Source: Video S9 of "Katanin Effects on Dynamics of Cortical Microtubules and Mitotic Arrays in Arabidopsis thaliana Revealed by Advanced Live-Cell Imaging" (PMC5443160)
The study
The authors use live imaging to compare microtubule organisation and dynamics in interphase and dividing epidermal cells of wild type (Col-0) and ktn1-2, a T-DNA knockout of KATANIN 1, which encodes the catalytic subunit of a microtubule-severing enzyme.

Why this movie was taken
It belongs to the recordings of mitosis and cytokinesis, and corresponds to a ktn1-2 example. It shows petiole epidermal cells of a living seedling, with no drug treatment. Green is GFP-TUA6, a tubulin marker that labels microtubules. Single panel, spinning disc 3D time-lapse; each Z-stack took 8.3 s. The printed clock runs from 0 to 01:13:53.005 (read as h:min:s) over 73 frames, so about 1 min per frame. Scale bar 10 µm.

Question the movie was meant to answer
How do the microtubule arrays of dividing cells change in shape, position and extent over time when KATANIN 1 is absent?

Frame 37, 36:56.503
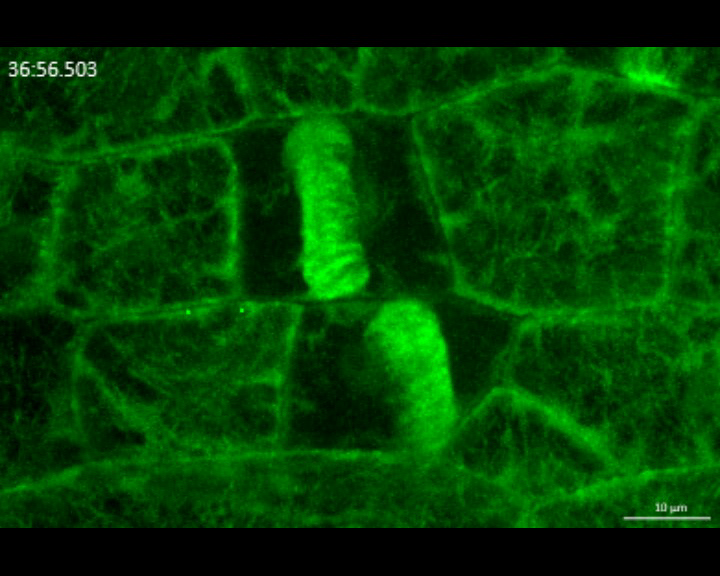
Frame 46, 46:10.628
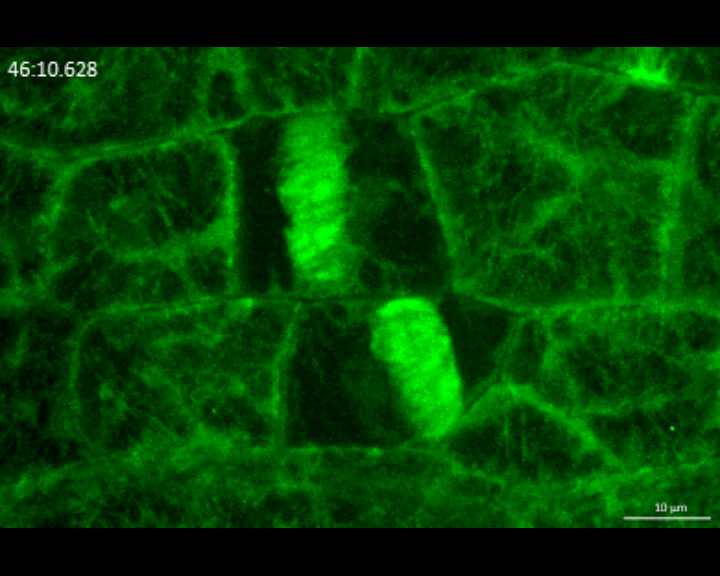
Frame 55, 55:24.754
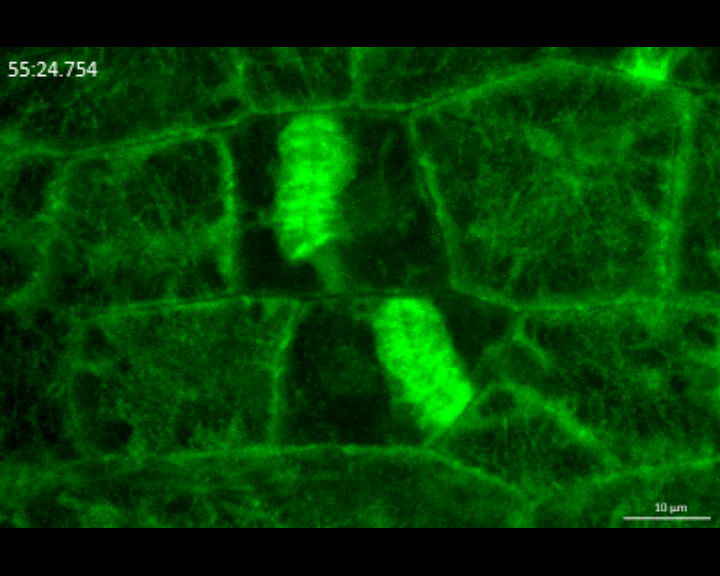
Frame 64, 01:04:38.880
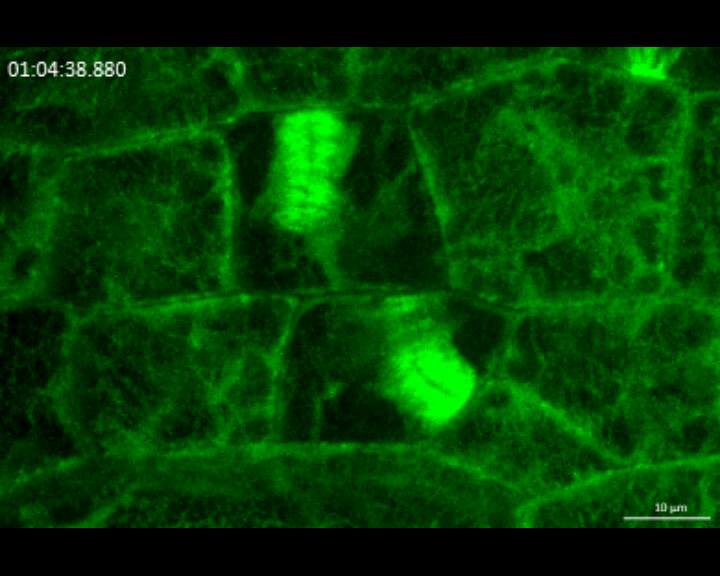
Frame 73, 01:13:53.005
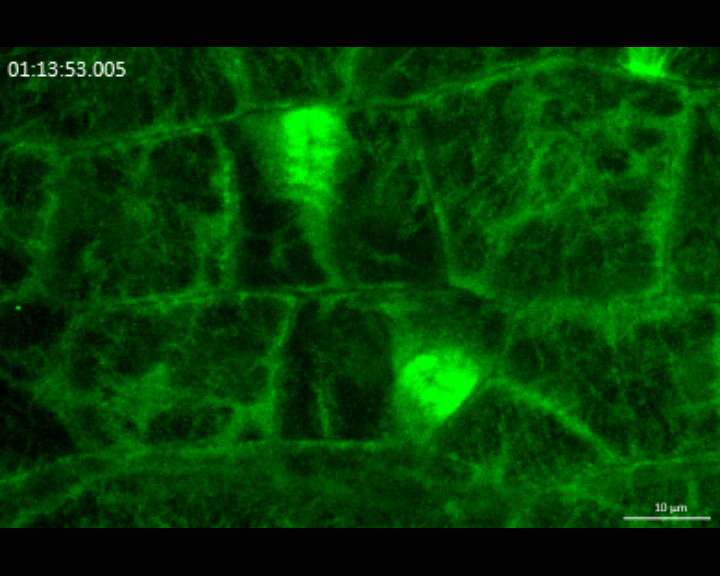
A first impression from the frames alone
Late relocation of the lower phragmoplast's far end and turning of its midline toward a different wall. Seen: the far end leaves the outer wall and comes to lie against the oblique neighbour wall by about frame 55. From frame 62 the midline in the dense body is short, sharp and angled differently from the earlier long axis, pointing toward that wall. Inference: either the plate is steered late to a new attachment site, or the original division site is weakly held without katanin. If the plate is curved in depth, a different part may simply dominate as the rest clears.

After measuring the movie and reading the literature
A new cell wall bends before it attaches
In one katanin-less Arabidopsis cell the first part of the growing partition stays fixed while its far end bends by about 10-18 degrees toward a sloping side wall, and the paper's later still shows a finished wall with a similar kink.

Three tests that the interpretation needs could not be run: there are no z-stacks, the preprophase band is gone before S9 starts, and no matched wild-type set exists. So this report concerns one cell seen in two dimensions.

The claim is that the far end of the lower phragmoplast leaves the outer wall late and that its midline then turns toward another wall. The far end does withdraw: its outline touches the outer-wall line in frames 16-40 and stands about 2 µm off from frame 58, as signal beside the oblique wall rises. But the array already lay at the foot of that wall by frames 31-37. It slid out of a corner rather than changing to a distant wall.

The midline is one bent line. Its near part stays at about 72-77 degrees, while its distal part turns by about 10 degrees (band tracing) or 12-18 degrees (line search at five positions) between frames 53 and 63, then holds. Artificial rotations are recovered within 2 degrees. Both body edges turn the same way. The absolute distal angle depends on position along the curve, and angles before frame 53 are unreadable. The short oblique midline from frame 62 is therefore the already turned distal piece, unmasked as the near part clears, not a new event.

Fig 9c shows the cell at 101 min, after this movie ends, with a kinked wall reaching the oblique wall (by eye). The final walls of both S9 cells look kinked. The caption says "bending" and the text does not analyse it. A lasting bend is thus supported.

Several results count against a wider claim. The gradual turn was measured in 1 of 3 ktn1-2 cells: the upper S9 cell shows little change and the S6 cell no trend. The one usable Col-0 cell bends by up to 28 degrees and then mostly straightens. The view changes slowly throughout, and the early plate probably lay tilted, so a plate curved in depth remains a serious rival.

The final plate would meet the oblique wall at roughly a right angle, as an old attachment rule predicts. The margin could equally be returning to its band site, as the authors propose for ktn1-2. Neither is tested. Guidance defects and aberrant insertion are known in tan1 air9 and maize dcd1, and oblique walls in katanin mutants.

What remains is a measured single case of a bending that the source figure already names. A division-site marker with a 3D plate stain in both genotypes would separate correction, retargeting and tilt.

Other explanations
1) Plate already curved or tilted in depth, with a section or focus change exposing another part (0.25). For: no clear midline and a hazy left side before about frame 46; wall pictures change around frames 43-46; right-hand neighbour sharpness falls slowly, 0.058 to about 0.045; image correlation with frame 57 falls on both sides in all three regions (to 0.4-0.7), so slow change of view cannot be excluded; contact with the oblique wall foot by frames 31-37. Against: no step in those measures during frames 53-63; only the distal half turns.
2) Unmasking as near microtubules clear: explains the look from frame 62, not the turn in frames 53-61. The search-position test shows that the line is curved, so part of any measured angle depends on where along it one looks.
3) Correction to the original band site, the authors' model for ktn1-2: untestable in S9, and at least as likely as retargeting.
4) Specific effect of katanin loss: weak. Col-0 bends up to 28 degrees transiently (1 cell); 1 ktn1-2 cell shows no trend.
5) Drift or tissue deformation: 5 px residual, less than the 22 px tip withdrawal, and it would not turn only one half.

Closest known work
Nearest: PMC5443160 (opened; source) already names and shows the bending. Left as new: the timing, the fixed near part with turning distal part, and the geometry of approach to the oblique wall, in one cell. PMC11234383 (passages opened): maize dcd1 time-lapse, phragmoplasts insert at aberrant sites, TAN1 recruited there; different mutant, has a marker. PMC9614452 (passages opened): phragmoplast guidance defects in tan1 air9. PMC7296145 (passages opened): about 20% oblique planes in katanin1 roots against 4%; outcome only. PMC7866812 (passages opened): fra2 cell plate defects; bent phragmoplast microtubules cited, no steering. PMC4190993 (passages opened): right-angle attachment rule, theory. PMC10118269 could not be opened.

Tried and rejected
Microtubule-stripe direction by structure tensor: dominated by body edges, erratic, not used. Distal angles before frame 53: no better than null spots. Whole-body long axis: meaningless once the near part clears. Oblique-wall line search late: caught the phragmoplast edge; only frames 10-46 used. Upper-cell tail direction by brightest pixel: jumped to the cell edge, rejected, so the bent tail there is by eye only. Saturation at most 5.8% of the box. First registration run failed on an argument, repeated.

